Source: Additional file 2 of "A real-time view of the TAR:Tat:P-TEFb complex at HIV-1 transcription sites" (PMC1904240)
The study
The authors use photobleaching (FRAP) in living human U2OS cells to measure how the viral activator Tat and its cofactor P-TEFb (Cyclin T1 and Cdk9) behave where HIV-1 RNA is made. The cells stably carry an HIV-1 reporter whose RNA has 24 MS2 binding sites, so a fluorescent MS2 protein can locate the transcription site in the nucleus.

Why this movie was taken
It is the FRAP example for Tat. Fluorescent Tat (GFP-Tat in the caption; Tat-CFP in the main text) was bleached at an HIV-1 transcription site, and image stacks were taken every 3 s for 3 min after the bleach on a wide-field microscope, with the site tracked in 3D. One greyscale panel, apparently the Tat signal; no clock or scale bar is visible in the frames supplied. The file has 100 frames, more than 3 min at 3 s would give, so the time per frame and the frame of the bleach are unsure.

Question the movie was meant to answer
After bleaching, does Tat fluorescence at the transcription site change over time, and if so how fast and how far?

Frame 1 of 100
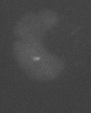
Tat is gathered at an HIV-1 transcription site inside the nucleus of a living U2OS cell, seen as one compact focus well above a dim pool of Tat filling the deeply indented nucleus. From other work, RNA polymerase II starting at the HIV-1 promoter soon makes TAR, an RNA hairpin at the 5′ end of the transcript. Tat binds TAR together with Cyclin T1, bringing in Cdk9, which phosphorylates the polymerase and its pausing factors and so releases productive elongation. The focus therefore probably reports many Tat molecules held on nascent RNA, though this single channel shows neither the RNA nor P-TEFb.

The focus is elongated, with a brighter and a fainter part, perhaps because several reporter copies or their transcripts are spread along the locus; movement during the stack could give the same shape. The diffuse pool is the likely source of replacement molecules.

Bleaching will destroy fluorescence without removing Tat, so any recovery must come from unbleached Tat exchanging with bound molecules. Its speed would reflect residence time, and its extent the exchangeable fraction. The strong focus suggests a pre-bleach state, but one frame cannot prove that, nor show whether Tat is already turning over.

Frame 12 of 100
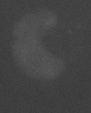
Tat at the transcription site has almost certainly just been bleached. The focus stays bright through frame 11 and is gone in frame 12, a loss within one frame. So abrupt a loss, strongest at the site, fits a laser pulse better than Tat release or transcription shutting off. Bleached Tat is probably still sitting on TAR, invisible, with transcription continuing.

The steady focus beforehand supports the pre-bleach reading and suggests Tat binding and release were in balance. Its two-part shape also persisted, making a real spread of reporter copies or transcripts more likely than movement during one stack.

The pulse also costs the free pool: nucleoplasmic Tat drops by about 12% overall, by roughly a quarter beside the site (part of that being the focus's lost blur) and by only a few per cent in the far lobe. Free Tat molecules passing through the beam were probably bleached and have begun to mix outward, without yet evening out across the bent nucleus. The return at the site should therefore depend on how quickly bleached Tat leaves and unbleached Tat binds, and also on how much bright Tat the thinned pool can still supply.

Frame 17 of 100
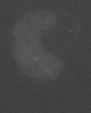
Unbleached Tat is now starting to accumulate again at the transcription site: a faint focus becomes discernible around frame 15 and stands out more clearly by frame 17, with roughly one-fifth of its pre-bleach excess over the nucleoplasm. This gradual return after an abrupt loss strengthens the bleaching interpretation. The nuclear pool as a whole stays at its lowered level, about a tenth below where it began, yet is still large enough to supply replacements.

Bleached Tat is probably leaving TAR and freeing places for fluorescent Tat, while new transcripts may also offer fresh TAR hairpins; this channel cannot separate the two. Some bleached fluorophores regaining fluorescence could contribute as well. Free Tat close to the site is still dimmer than in the far lobe, so supply by diffusion may slow this first return a little, on top of the time Tat spends bound.

The recovering focus is again elongated, suggesting that Tat is returning to the same extended array of binding sites, which outlasted the bleach. At the nominal 3 s spacing, these five frames would span about 15 s, too early to judge how much Tat is exchangeable.

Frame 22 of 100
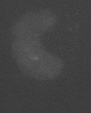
Unbleached Tat keeps building up steadily at the transcription site, whose excess over the nucleoplasm rises from about one-fifth of its pre-bleach value at frame 17 to between a third and two-fifths by frames 20–22. The peak changes little over the last three frames, but the light summed over the whole focus still climbs, so there is no plateau.

Ten frames after the loss, at most about 30 s at the nominal spacing, the site is still well below its pre-bleach brightness. Many bound Tat molecules therefore probably stay for seconds to tens of seconds, then leave and are replaced, so the Tat–TAR complex seems to be renewed while the site persists. Continued recovery makes rapid fluorophore reactivation a less likely sole cause.

Tat is returning unevenly: the part of the focus nearer the nuclear indentation is now brighter, with a fainter extension beside it. That end may hold more nascent TAR or exchange Tat faster, though uneven bleaching could also contribute.

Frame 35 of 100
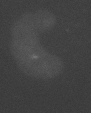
Tat at the transcription site is still being exchanged for unbleached molecules, but more slowly. The excess of the focus rises from about two-fifths of its pre-bleach value at frame 22 to about 55% at frames 33–35, several times the flicker between frames, passing the halfway mark near frame 27. The gain per frame is now roughly a third of that in the first ten frames after the loss. A slowing return is expected as fewer bleached molecules remain to be replaced; it is too early to call a plateau or an immobile fraction.

The fainter part of the focus becomes clearer from about frame 31, and by frame 35 the Tat signal forms a short bar with a weak side spot. This weakens my earlier suggestion that the end nearer the indentation simply holds more TAR: the other part may have recovered later, or the locus may have turned or shifted in focus.

The nucleoplasmic pool stays near 90% of its pre-bleach level, so Tat supply is probably not limiting. About 23 frames after the loss (roughly 70 s at the nominal spacing), continued recovery suggests some Tat stays bound for tens of seconds, while the site persists.

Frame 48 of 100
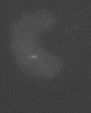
Exchange of Tat at the transcription site has entered a slow phase. The focus gains about a tenth to an eighth of its pre-bleach excess between frames 35 and 48, reaching nearly 70%, a small step beside the flicker between neighbouring frames. Most readily exchanged Tat has probably turned over, leaving a slower remainder that either sits longer on TAR, perhaps stabilised by Cyclin T1, or departs only when the finished RNA is released. The focus is still weaker than before the bleach, and slow exchange, an immobile fraction, bleached Tat still in the shared pool or a changed amount of bound Tat could each contribute.

From frame 37 to 46, the Tat-bound locus mostly shows a brighter part nearer the indentation and a fainter extension on the other side. This partly restores the idea that nascent TAR is unevenly spread, although by frame 48 the peak lies more centrally, so small turns of the locus remain possible. About 36 frames after the loss (nominally 110 s), nucleoplasmic Tat is still roughly a tenth below its pre-bleach level but is not falling. Imaging itself is therefore not visibly draining the pool, and recovery at the site should be judged against this slightly reduced supply.

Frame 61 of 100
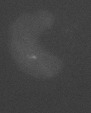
Recovery of Tat at the transcription site is now so slow that this interval barely resolves it. The focus holds near 70% of its pre-bleach excess between frames 48 and 61, with any gain no larger than the flicker between neighbouring frames, although its average is slightly above that of the preceding thirteen frames. A flat signal need not mean that exchange has stopped: once bound and free Tat contain the same proportion of bleached molecules, continued turnover no longer changes the fluorescence. The free pool, however, stands near 90% of its starting level while the focus is near 70%, so the two have not reached the same proportion. Either some bleached Tat is still held at the site, or less Tat is bound than before.

The Tat-bound locus mostly keeps its brighter part nearer the indentation, with a fainter tail away from it, so the central peak at frame 48 was probably a passing change in orientation or focus. The tail bends and separates variably, consistent with small chromatin movements around an otherwise persistent array of nascent TAR. Some 49 frames after the loss (nominally about 150 s), nucleoplasmic Tat is creeping up rather than falling, so imaging bleaching is unlikely to be hiding a large rise.

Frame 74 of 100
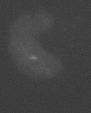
Unbleached Tat is still accumulating at the transcription site, so exchange had not ended at frame 61. The excess of the focus climbs from about 70% of its pre-bleach value near frame 61 to just over 80% by frames 72–74, well outside the flicker, and its peak rises a little too. The Tat-bound extension also looks fuller and more continuous in frames 72 and 74. Longer-held Tat is probably being replaced, perhaps as slow complexes come apart or as finished transcripts leave and new TAR takes their place. Chromatin turning so that more of the locus lies in focus could add to the last few frames.

The nucleoplasmic pool is also brightening slowly, by about 2% since the previous interval, and is now nearly as bright beside the site as in the far lobe. Mixing can level the pool but cannot raise its total, so some fluorophores may be recovering from a reversible dark state, newly imported or matured Tat may be arriving, or the nucleus may be thickening. The rise is too small to account for the gain at the site.

The array keeps its brighter end nearer the indentation while its tail shifts between split and joined forms, so the site persists as its shape fluctuates. Frame 74 is nominally about 186 s after the loss, already past the stated 3 min, so the times derived from 3 s spacing are only approximate.

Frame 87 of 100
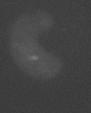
Tat at the transcription site holds the higher level reached by frame 74, with no further sustained gain through frame 87. The excess of the focus swings between roughly 70 and 90% of its pre-bleach value, low around frames 76–79 and 83–85, higher at 80–82 and 86–87, and averages about 80%. The swings go with the shape of the Tat-bound locus: its extension is faint by frames 76–78, longer at 81 and short again at 85. Changing orientation or focus of the locus therefore explains the swings better than Tat binding and leaving in bursts, though bursts of transcription cannot be excluded.

The locus persists while its outline shifts, probably through small chromatin movements, and its brighter end stays nearer the indentation. If nascent TAR is still being made and released, as seems likely, the site's Tat must be continually renewed, but this flat signal cannot show it. Nor can it separate a small long-held fraction from very slow recovery. Imaging bleaching is unlikely to be masking much, because nucleoplasmic Tat is still edging upward, to about 94% of its pre-bleach level.

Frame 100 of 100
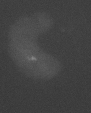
Tat at the transcription site ends the movie at about 87% of its pre-bleach excess, slightly above the previous interval's average, with no clear rise within these frames. The peak sharpens over the last few frames while the summed light stays level, so chromatin turning or a focus shift explains the sharper focus better than extra bound Tat. The locus changes from a compact bar to a longer one by frames 93–96, then to a peak with a weak side spot by frames 98–100. This suggests a flexible array of nascent TAR that keeps its overall position in the nucleus.

Over the whole movie, most bound Tat is replaced while the site persists. Recovery is fastest in the first ten frames, passes half near frame 27, and then continues slowly in small steps. The nucleoplasmic pool, lowered by about 12% at the bleach, has climbed back to about 96% of its starting level, so the site now sits within roughly a tenth of what the pool would predict. That leaves little room for a large, permanently bound Tat fraction, though a small one, or slightly less TAR than at the start, would fit. Bound times of tens of seconds fit the fast part of the curve; the uncertain frame spacing prevents a firmer value.

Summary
Tat gathers at an HIV-1 transcription site and exchanges with a diffuse nuclear pool. From other work, Tat binds TAR on nascent RNA with Cyclin T1 [PMC4013717] and brings in Cdk9, which releases paused polymerase. This channel shows only Tat.

The focus is bright through frame 11 and lost in frame 12, almost certainly by bleaching. The pulse also lowers nucleoplasmic Tat by about 12%, more beside the site than in the far lobe. Unbleached Tat is discernible at the site again around frame 15 (about 10 s after the loss at 3 s per frame), regains over a third of the pre-bleach excess by frames 20–22 (about 30 s), half near frame 27 (about 45 s) and nearly 70% by frame 48 (about 110 s). It then creeps up to about 76% over frames 62–74, 80% over 75–87 and 87% over 88–100. Meanwhile the pool returns to about 96%. These times are nominal: if the post-bleach frames cover only 3 min, each interval is nearer 2 s, and the spacing may not be constant.

Individual Tat molecules are thus replaced while the site persists, probably as they leave TAR and as new transcripts offer fresh hairpins.

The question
Yes: Tat fluorescence returns to the transcription site, quickly at first and then slowly to the end of the movie. Frames 11–12 show the loss, 15–22 the early return, 23–48 the slowing and 49–100 a slow further rise with pauses. Half of the excess is back in roughly 30–50 s, depending on the frame interval, compatible with Tat staying bound for tens of seconds. One exponential describes the curve poorly because of the slow late rise, so a single rate would mislead.

Recovery is large: about 87% of the pre-bleach excess, or about 90% relative to the pool. The remaining tenth could be long-held Tat, slightly less bound Tat, or focus changes. Imaging bleaching is an unlikely cause, because the pool brightens rather than fades.

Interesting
1. The nuclear pool falls at the bleach and then slowly regains most of the loss. Mixing alone cannot restore a total, so some tags may leave a reversible dark state (known for GFP-type tags, PMC4169462), new Tat may arrive, or the nucleus, whose outline shrinks slightly, may thicken. In the study's Cdk9 movie the pool also drops at the bleach but does not climb back, so the rise is not a general effect of the imaging. The rise is clear, its cause uncertain. A control bleach away from the site, and bleaching in fixed cells, would separate these.

2. The Tat-bound locus is elongated, and its fainter tail bends and separates (compare frames 48, 74 and 100). Late in the movie the tail is at least as bright as before the bleach, while the central part remains dimmer. The tail may exchange Tat faster, or the locus may have stretched or turned. Confidence is moderate for the difference and low for the cause. Imaging MS2-tagged RNA and labelled reporter DNA together in 3D would test this.

3. Tat shows no strong nucleolar enrichment, although Tat has a nucleolar localisation signal and binds nucleolar NPM1 [PMC10638354]. A broad patch in the smaller lobe is about 15% brighter than its surroundings for most of the movie; it could be weak nucleolar Tat or simply a thicker part of the nucleus. Confidence is low. A nucleolar marker, compared across Tat expression levels, would test it.

4. A very faint spot lies outside the nucleus, across from the indentation, throughout. It drifts in the same direction as the nucleus but about twice as far, so it is probably a separate cytoplasmic body: Tat in a vesicle, or an autofluorescent granule. Confidence in its identity is very low. Cells without tagged Tat, and endosome or lysosome markers, would distinguish these.

